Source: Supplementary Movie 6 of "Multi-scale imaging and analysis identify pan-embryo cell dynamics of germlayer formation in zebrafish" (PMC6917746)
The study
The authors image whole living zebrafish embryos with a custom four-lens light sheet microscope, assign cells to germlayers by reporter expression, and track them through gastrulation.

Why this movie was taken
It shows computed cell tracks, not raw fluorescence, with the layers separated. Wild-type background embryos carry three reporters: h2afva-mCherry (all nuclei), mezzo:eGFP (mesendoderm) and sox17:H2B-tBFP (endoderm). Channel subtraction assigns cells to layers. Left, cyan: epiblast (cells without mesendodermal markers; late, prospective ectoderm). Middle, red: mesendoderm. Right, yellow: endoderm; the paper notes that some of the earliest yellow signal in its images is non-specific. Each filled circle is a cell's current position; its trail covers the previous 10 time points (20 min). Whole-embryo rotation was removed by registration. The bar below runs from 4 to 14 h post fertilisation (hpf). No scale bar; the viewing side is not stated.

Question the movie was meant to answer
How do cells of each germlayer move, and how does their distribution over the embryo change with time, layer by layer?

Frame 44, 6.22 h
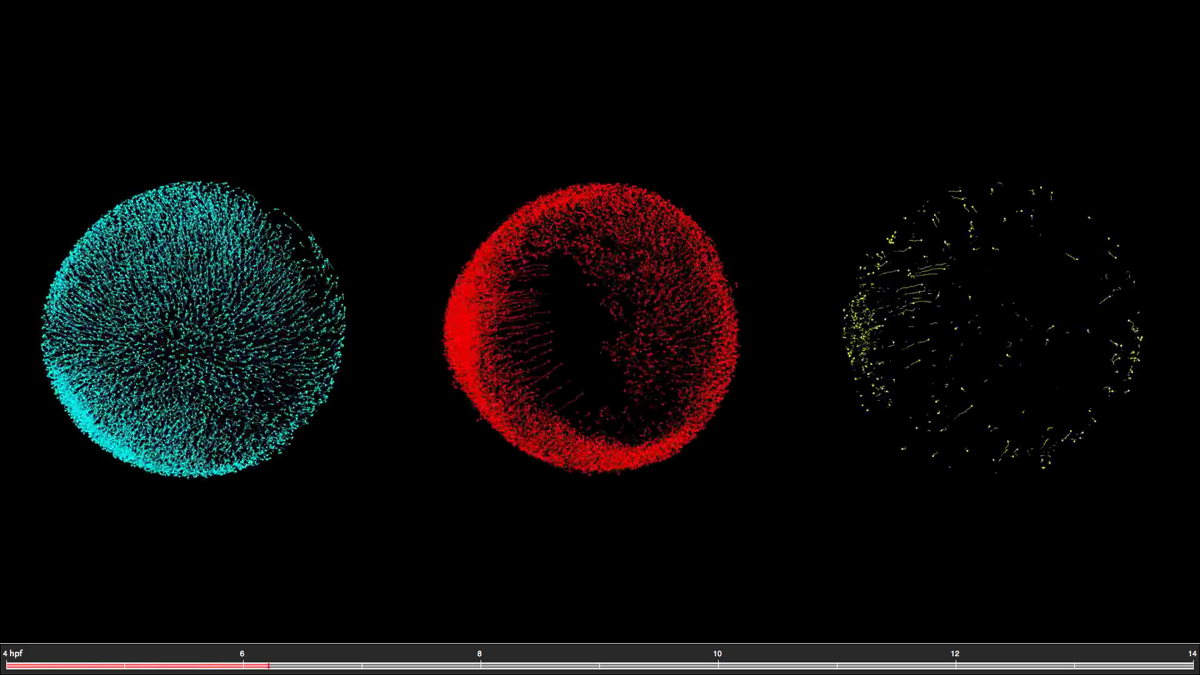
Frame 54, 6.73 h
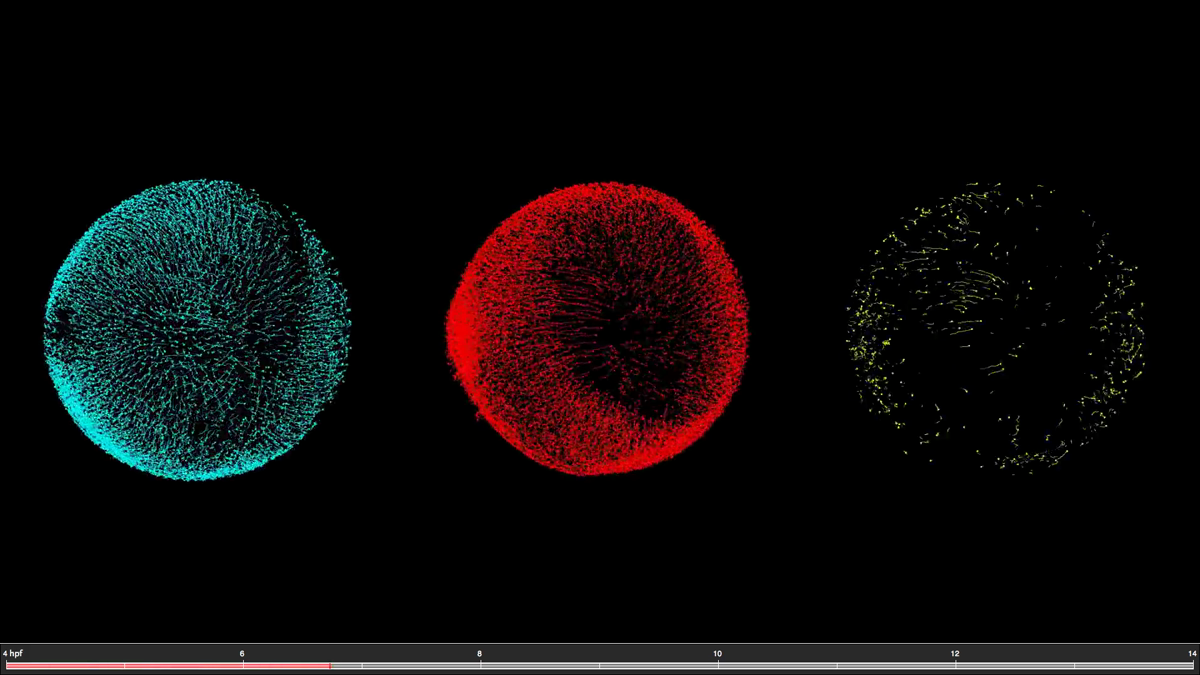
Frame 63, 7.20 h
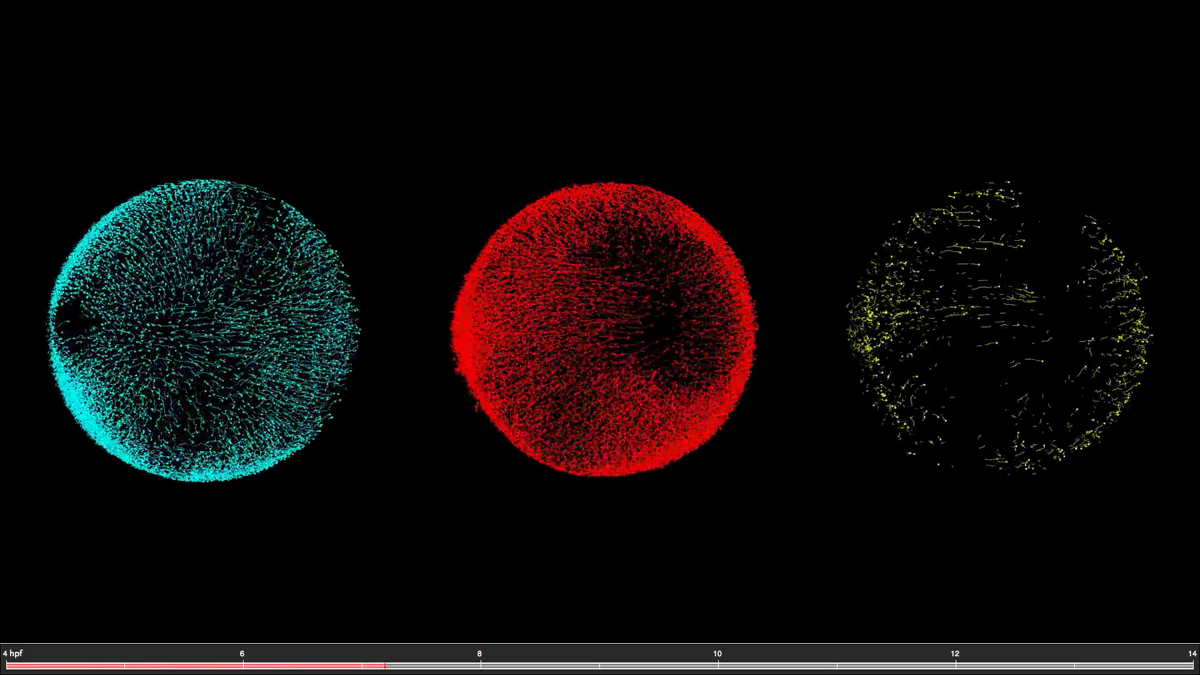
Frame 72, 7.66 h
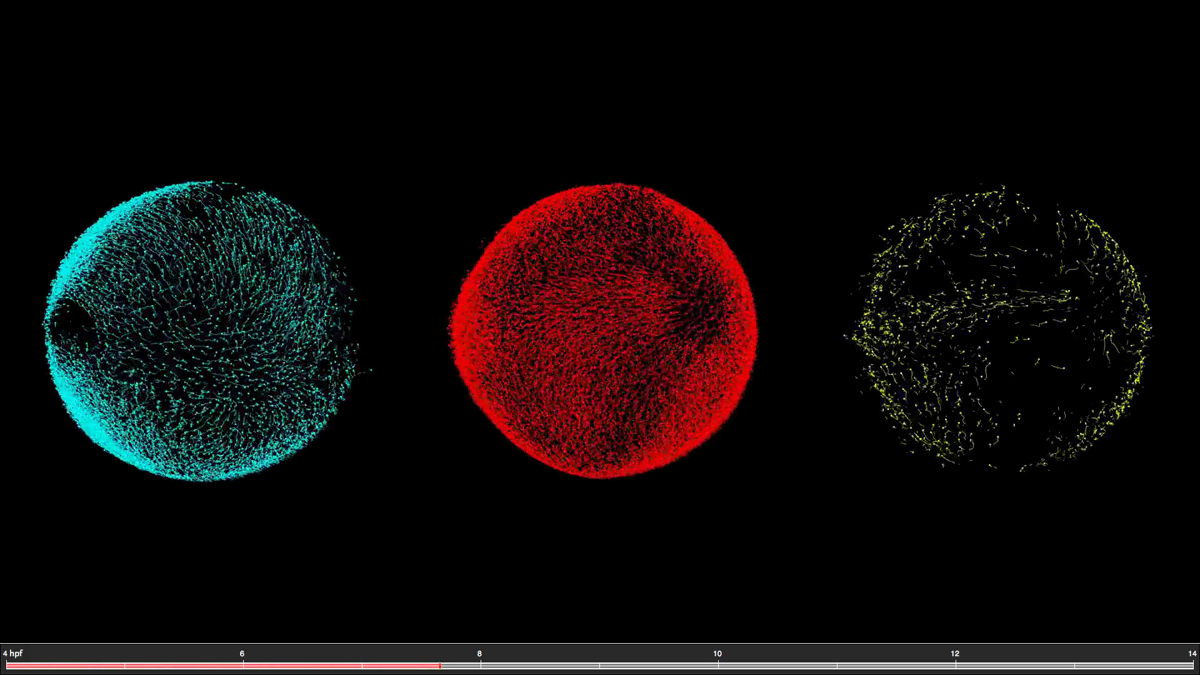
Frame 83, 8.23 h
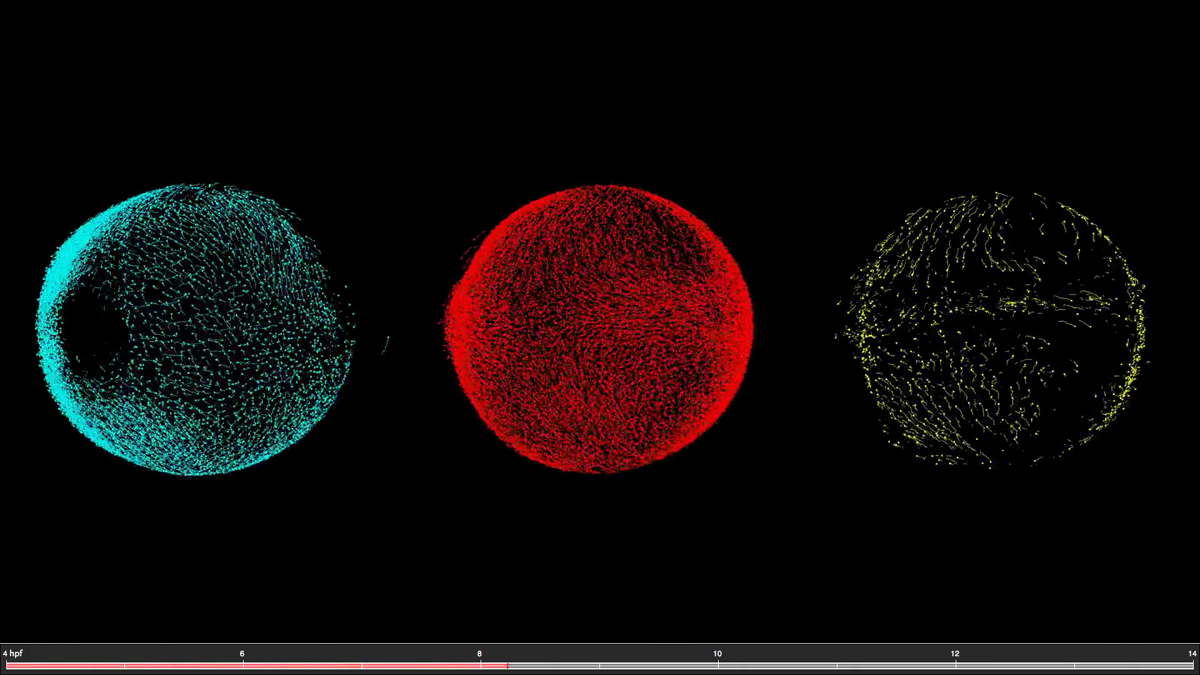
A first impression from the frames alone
The inward front and outward epiblast may lie on opposite faces of the embryo; the closing gap ends where the tailbud later forms. Seen: from about 5.7 h mezzo-positive cells stream inward from the dense sector. The remaining mezzo-poor gap drifts from the centre toward the opposite edge, becomes a small hole by about 7.97 h, and vanishes at the side that later holds the tailbud. Epiblast radiates outward throughout. Notes read this as internalised mesendoderm crawling animalward beneath epiblast. A second reading deserves testing: in a vegetal-side view, inward motion on the near face could be the margin or yolk syncytial nuclei moving vegetally, while outward epiblast lies on the far face. A vegetal gap drifting toward the tail end fits the quarter turn proposed in the summary, whereas a far-side animal-pole gap should drift the other way in that turn. Against this reading, margin epiboly alone should not reach the centre of the projection by about 6.7 h, so rotation would have to contribute, and the epiblast's radiating centre does not obviously shift at that time. Neither reading is comfortable, and the evidence for internalisation depends on which is right.

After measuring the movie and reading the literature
Closing red gap is probably the vegetal opening
In this see-through cell-track movie, the red cells that seem to stream under the blue layer are more likely the embryo's dorsal edge spreading over the yolk on the opposite face, although which face is nearer the viewer stays uncertain.

What cannot be settled first: the movie is a transparent projection, the 3D tracks are not available here, and some fits go against each other. Everything below concerns one front in one embryo.

The observation is real. The red-free area shrinks from 47.5% of the disc at 5.65 h to 0.5% at 7.51 h while its centroid drifts to +0.57 R, toward the later tailbud side. After removing static trails, the front moves inward at 4-6 px/frame in 6 of 6 windows. Epiblast moves outward, leftward in 5 of 7 times on the left and rightward in 7 of 7 on the right.

Which face carries the front? Movie 5, a sagittal slab, shows the two candidates. Between 5.65 and 7.35 h the dorsal margin moves 56 degrees vegetally, while the animalward dorsal front moves only 14. With a fixed camera tilt the margin explains the front clearly better (RMS 0.05-0.22 R against 0.25-0.34 R). If the near face may drift by 30-60 degrees, both fit equally. Such a drift would move the epiblast sideways at 2-5 px/frame; the measured mean shift is about 0.5. In Movie 5 the vegetal red-free arc closes and the animal one stays open. I therefore favour the vegetal margin, at about 78%. Several results resist: whole-gap overlap prefers a drift opposite to that of the front, the ventral edge does not share the dorsal offset, and closure is about an hour early.

Which face is near is open. In Movie 4, the same tracks merged, cyan covers red at the front in the majority of overlapping pixels in 28 of 28 frame and threshold combinations. That suggests an animal-side view, and draw order is not fixed. But with perspective the front fits a vegetal-side camera better, as the first reader proposed. I lean to animal side, 60 to 40.

So the first reader's second reading, opposite faces with a vegetal gap, is the better one; its vegetal-side camera is possible; its large rotation is not seen. Its stated refutation, front cells under epiblast on the same face, is not met but cannot be tested without depth data. The right-hand cloud mostly moves outward with the epiblast, so I no longer assign it to animalward hypoblast.

The biology is already in the source: epiboly, internalisation and animalward movement are described and plotted. What remains is a caution: this front in Movie 6 should not be taken by itself as internalised mesendoderm crawling under the epiblast.

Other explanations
A. Internalised mesendoderm moving animalward under the epiblast on the same face makes the left front. For: the paper reports this stream; it would also put cyan over red; it fits as well if a drift is allowed. Against: that drift is not seen in the epiblast flow, and without it the fit is poor. About 18%.
B. Camera side (not exclusive of the best explanation). Animal side, for: at the front, cyan covers red in the majority of doubly lit pixels in 28 of 28 frame/threshold combinations (red on top 0-39%; red visible in 96-99% of red-only control pixels); draw order is not fixed, since red wins 53-55% overall at frames 78-84; gap overlap with perspective and no drift is 0.70 versus 0.65-0.66. Vegetal side, for: with perspective and no drift, the front fits the margin best there (RMS 0.054 versus 0.181 R at D = 3). These conflict; without perspective the two cannot be told apart. The share of red on top depends strongly on threshold.
C. Rotation carries the front. Mean epiblast sideways shift is about 0.5 px/frame against 4-6 for the front, so rotation of the size needed is not seen; a small residual is not excluded.
D. Yolk syncytial nuclei in the front. Not tested; the front is in the mezzo-positive class. About 3%.
E. Cells switching class. Not tested for the left front, though it has a coherent +4 to +6 px/frame motion. It may explain the right-hand cloud, which moves outward with the epiblast in 6 of 8 windows.

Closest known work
Nearest: PMC6917746 (source, opened), the same movements resolved in depth. PMC8481280 (opened at passages): light-sheet velocity maps from 8 hpf, dorsal and ventral views, epiboly and a tailbud extending from the vegetal pole; later start and no germlayer labels. PMC9473572 and PMC5679751 (search openings only): directed mesodermal migration in zebrafish gastrulation. What is left as new is only a caution on reading Movie 6.

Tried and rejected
Ordinary PIV and head-pair displacement: zero-biased; the latter missed the visible front, so its zeros count for nothing. Kymograph texture as evidence of no rotation: withdrawn, replaced by a check. Whole-image correlation: chose dorsal on the wrong side. Trail-focus tracking: too scattered. Near-only and far-only gap models: 0.53-0.61 and 0.57-0.65 without drift across both camera sides and perspectives, so gap overlap alone excludes neither. My first version called the right-hand cloud animalward hypoblast and the camera side about 75% certain; checks speak against both.

